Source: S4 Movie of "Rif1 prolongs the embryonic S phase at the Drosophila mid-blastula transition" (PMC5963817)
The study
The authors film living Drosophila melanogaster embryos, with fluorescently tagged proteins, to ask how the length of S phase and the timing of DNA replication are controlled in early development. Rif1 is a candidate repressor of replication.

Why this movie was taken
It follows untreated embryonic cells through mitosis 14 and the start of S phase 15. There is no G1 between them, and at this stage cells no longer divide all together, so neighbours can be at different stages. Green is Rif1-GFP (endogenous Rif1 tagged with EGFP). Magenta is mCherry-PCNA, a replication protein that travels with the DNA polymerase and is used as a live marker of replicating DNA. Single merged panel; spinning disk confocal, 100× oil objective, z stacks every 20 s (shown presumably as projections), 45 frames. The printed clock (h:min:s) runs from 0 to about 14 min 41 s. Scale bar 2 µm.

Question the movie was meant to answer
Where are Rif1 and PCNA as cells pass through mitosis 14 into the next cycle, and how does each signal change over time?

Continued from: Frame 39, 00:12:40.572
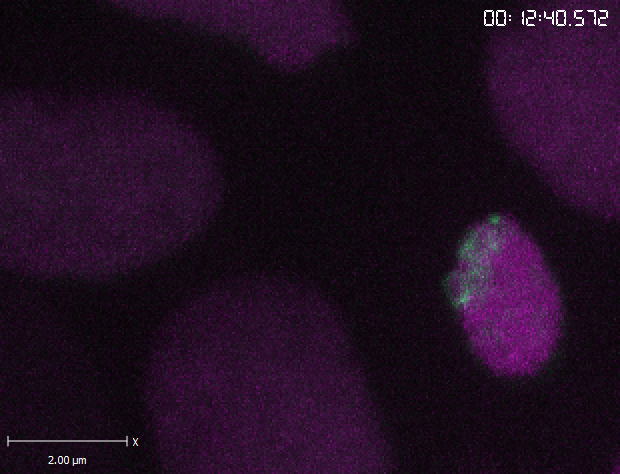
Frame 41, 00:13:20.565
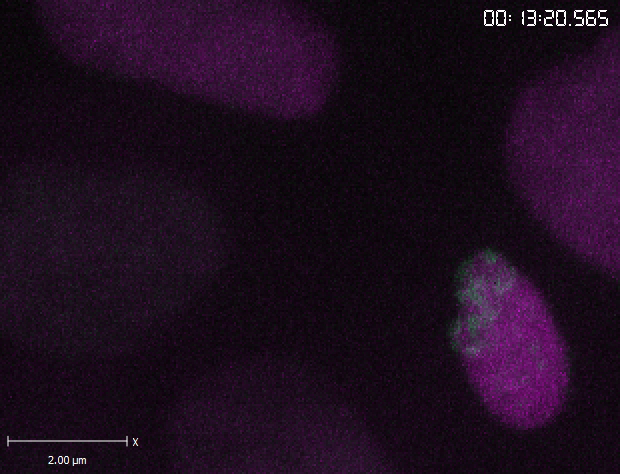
Two large G2 neighbours are probably entering mitosis 14. In the better-seen one, PCNA's excess over the surrounding cytoplasm falls by more than half between 12:40 and 13:20. Over the same time its diffuse Rif1 drops only about a tenth, the nuclear outline does not shrink and PCNA rises slightly in the cytoplasm around it. The other also loses PCNA much faster than Rif1. Tissue leaving the imaged depth should dim both proteins together, so the envelope is probably becoming permeable to PCNA while Rif1 lingers. The upper neighbour keeps its PCNA as it comes further into view.

The third-pair nucleus remains in what is probably early S phase 15. At 13:00 Rif1 lies along the outer edge of the cap, in an upper strip and a lower lobe separated by a notch. By 13:20 it spreads into fine strands around two small, PCNA-containing bulges. The domain widens as its average Rif1 falls by nearly a third, so satellites are probably loosening, with bleaching or partial release also possible. PCNA reaches more of the cap but stays lower than in the nuclear body and forms no foci, so satellite replication is not evident.

The nucleus lengthens to about 3.1 µm while its width holds or narrows slightly and its area hardly changes, so it is reshaping rather than growing.

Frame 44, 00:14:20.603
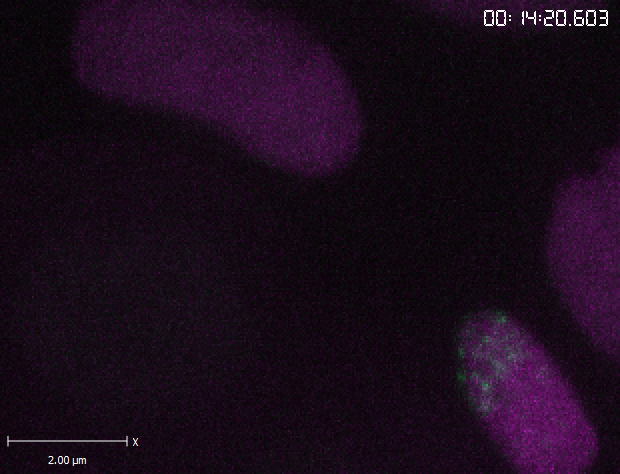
The third-pair nucleus keeps Rif1 on its pole-facing heterochromatin, probably still in early S phase 15, while that domain opens into a finer network. The notch and bulges smooth into a continuous nuclear outline by 14:00, and Rif1 then lies in small foci along the outer margin joined by weak strands further inside. Individual foci shift between frames, but the domain keeps its place and extent, so satellite DNA is probably decondensing into smaller Rif1-bound clusters. The domain's Rif1 dims by a further seventh or so. PCNA in the same nucleus dims about as much, so bleaching or depth can explain this, and slow Rif1 release can be neither shown nor excluded.

PCNA stays even through the nuclear body and lower among the Rif1 strands. No bright PCNA focus replaces Rif1 there, some 260 seconds after import became visible, which fits satellites that have not begun replicating.

The neighbour entering mitosis continues. Its PCNA is now almost level with its cytoplasm, inside a broad rounded cell, while its diffuse Rif1 still outlines the former nucleus at about half its earlier strength. Rif1 therefore leaves more than a minute after PCNA, whether through size, weak chromatin binding or a staged loss of the envelope barrier. The upper neighbour bends into a bean shape but keeps even PCNA, still G2-like.

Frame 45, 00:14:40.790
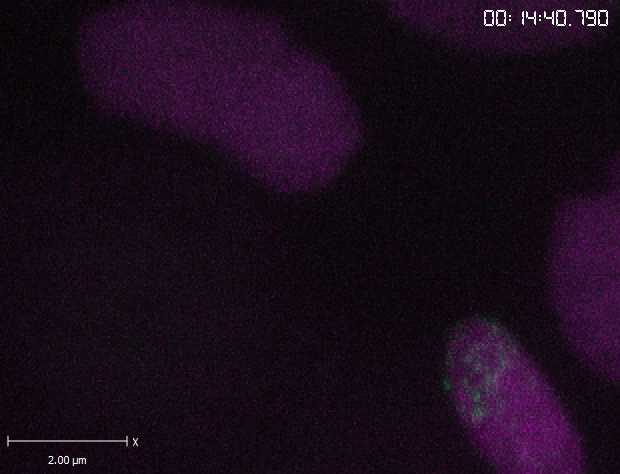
The third-pair nucleus ends the movie probably in early S phase 15, with Rif1 still concentrated on its pole-facing heterochromatin. Over these 20 seconds that domain keeps its place and extent. The focus at the nuclear tip weakens, but a PCNA-poor spot on the outer margin and a pair of inner foci persist among the strands. Rif1 is nonetheless weaker than it was: the domain's summed signal is a little over half its value at 12:00. PCNA in the same nucleus has fallen by about 30 percent, so bleaching or depth accounts for part of this and slow Rif1 release may account for the rest. PCNA stays diffuse in the nuclear body and lower among the strands, about 280 seconds after import became visible, so satellite replication is still not evident.

In the neighbour entering mitosis, PCNA is nearly uniform through the rounded cell and only a faint Rif1 shadow marks the former nucleus, approaching the state of the first mitotic cell. The upper neighbour's bend relaxes slightly while its PCNA stays even, still G2-like.

Across three divisions, Rif1 reached chromosomes about 80 seconds before PCNA entered, then remained mainly on heterochromatin. That order would let Rif1 restrain satellite origins before forks start. The recording stops before Rif1 is cleared from satellites or they replicate, so it cannot test whether one triggers the other.

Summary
As cells of the *Drosophila* embryo leave mitosis 14, Rif1 reloads onto chromosomes before their nuclei admit PCNA. At 0:00 the central cell spreads PCNA throughout its volume and shows no chromosomal Rif1. Small neighbours with Rif1 foci are probably already in S phase 15, while larger nuclei with even PCNA and no foci are probably in G2 of cycle 14. Falling mitotic kinase activity probably lets Rif1 rebind in late anaphase or telophase, and envelope resealing then lets PCNA in. Three sister pairs follow this order: Rif1 is first clear at about 2:40, 5:00 and 8:40, and PCNA at about 4:00, 6:20 and 10:00. As PCNA fills each nucleus, Rif1 weakens over bulk chromatin but stays in a pole-facing cap, probably satellite heterochromatin carried there by leading centromeres. A PCNA patch beside the cap evens out within about 100 seconds. In the third pair's visible nucleus, the cap opens into a fine, dimmer Rif1 network by 14:20. Meanwhile G2 nuclei enter mitosis (9:40–10:20 and 12:40–14:40), losing PCNA before their diffuse Rif1. In other work, Rif1 recruits phosphatase to restrain origins (PMC9245680), so early loading could delay satellite replication.

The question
The movie answers most of the question. Mitotic exit is clear: Rif1 covers segregated chromosomes (3:20–3:40, 5:20–6:00, 9:00–9:40), PCNA enters about 80 seconds after Rif1 is detected, and Rif1 then stays in the cap while PCNA fills the rest (5:00, 7:20, 11:20, 14:40). The lag carries 20-second sampling and detection limits, and the third pair rests mainly on one sister. Mitotic entry is also seen: PCNA disperses into the cytoplasm, and Rif1, already without foci, fades later. The start of S phase 15 is inferred from nuclear PCNA, which never resolves into clear replication foci. Rif1 in the third cap falls to a little over half between 12:00 and 14:40, but bleaching or depth explains part of this. Clearance of Rif1 from satellites and their replication are not seen, and causation is untested.

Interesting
1. PCNA briefly concentrates beside the Rif1 cap (5:00, 7:20, 11:20). This could be the first forks or unbound PCNA in a chromatin-poor pocket. I am confident that it recurs, but unsure of its cause. EdU pulses, photobleaching recovery of PCNA, and a histone marker would separate these.

2. The Rif1 domain loosens into small foci and strands (12:40–14:40) while the nucleus lengthens to about 3.1 µm at nearly constant area. Satellites may decondense before they replicate, with some Rif1 still bound. My confidence is moderate to low, because one nucleus shows it and may have rotated. Live satellite-DNA probes with HP1, imaged in full 3D in many nuclei, would test it.

3. At mitotic entry, PCNA in one G2 nucleus halves by about 13:00, but its diffuse Rif1 halves only near 14:20. Staged loss of the envelope barrier, with the larger Rif1 leaving later, or weak Rif1 binding to chromatin could explain this. The order is clear in the best-seen nucleus and supported in two others; the cause is a guess. Inert tracers of different sizes with a histone and an envelope marker would test it.

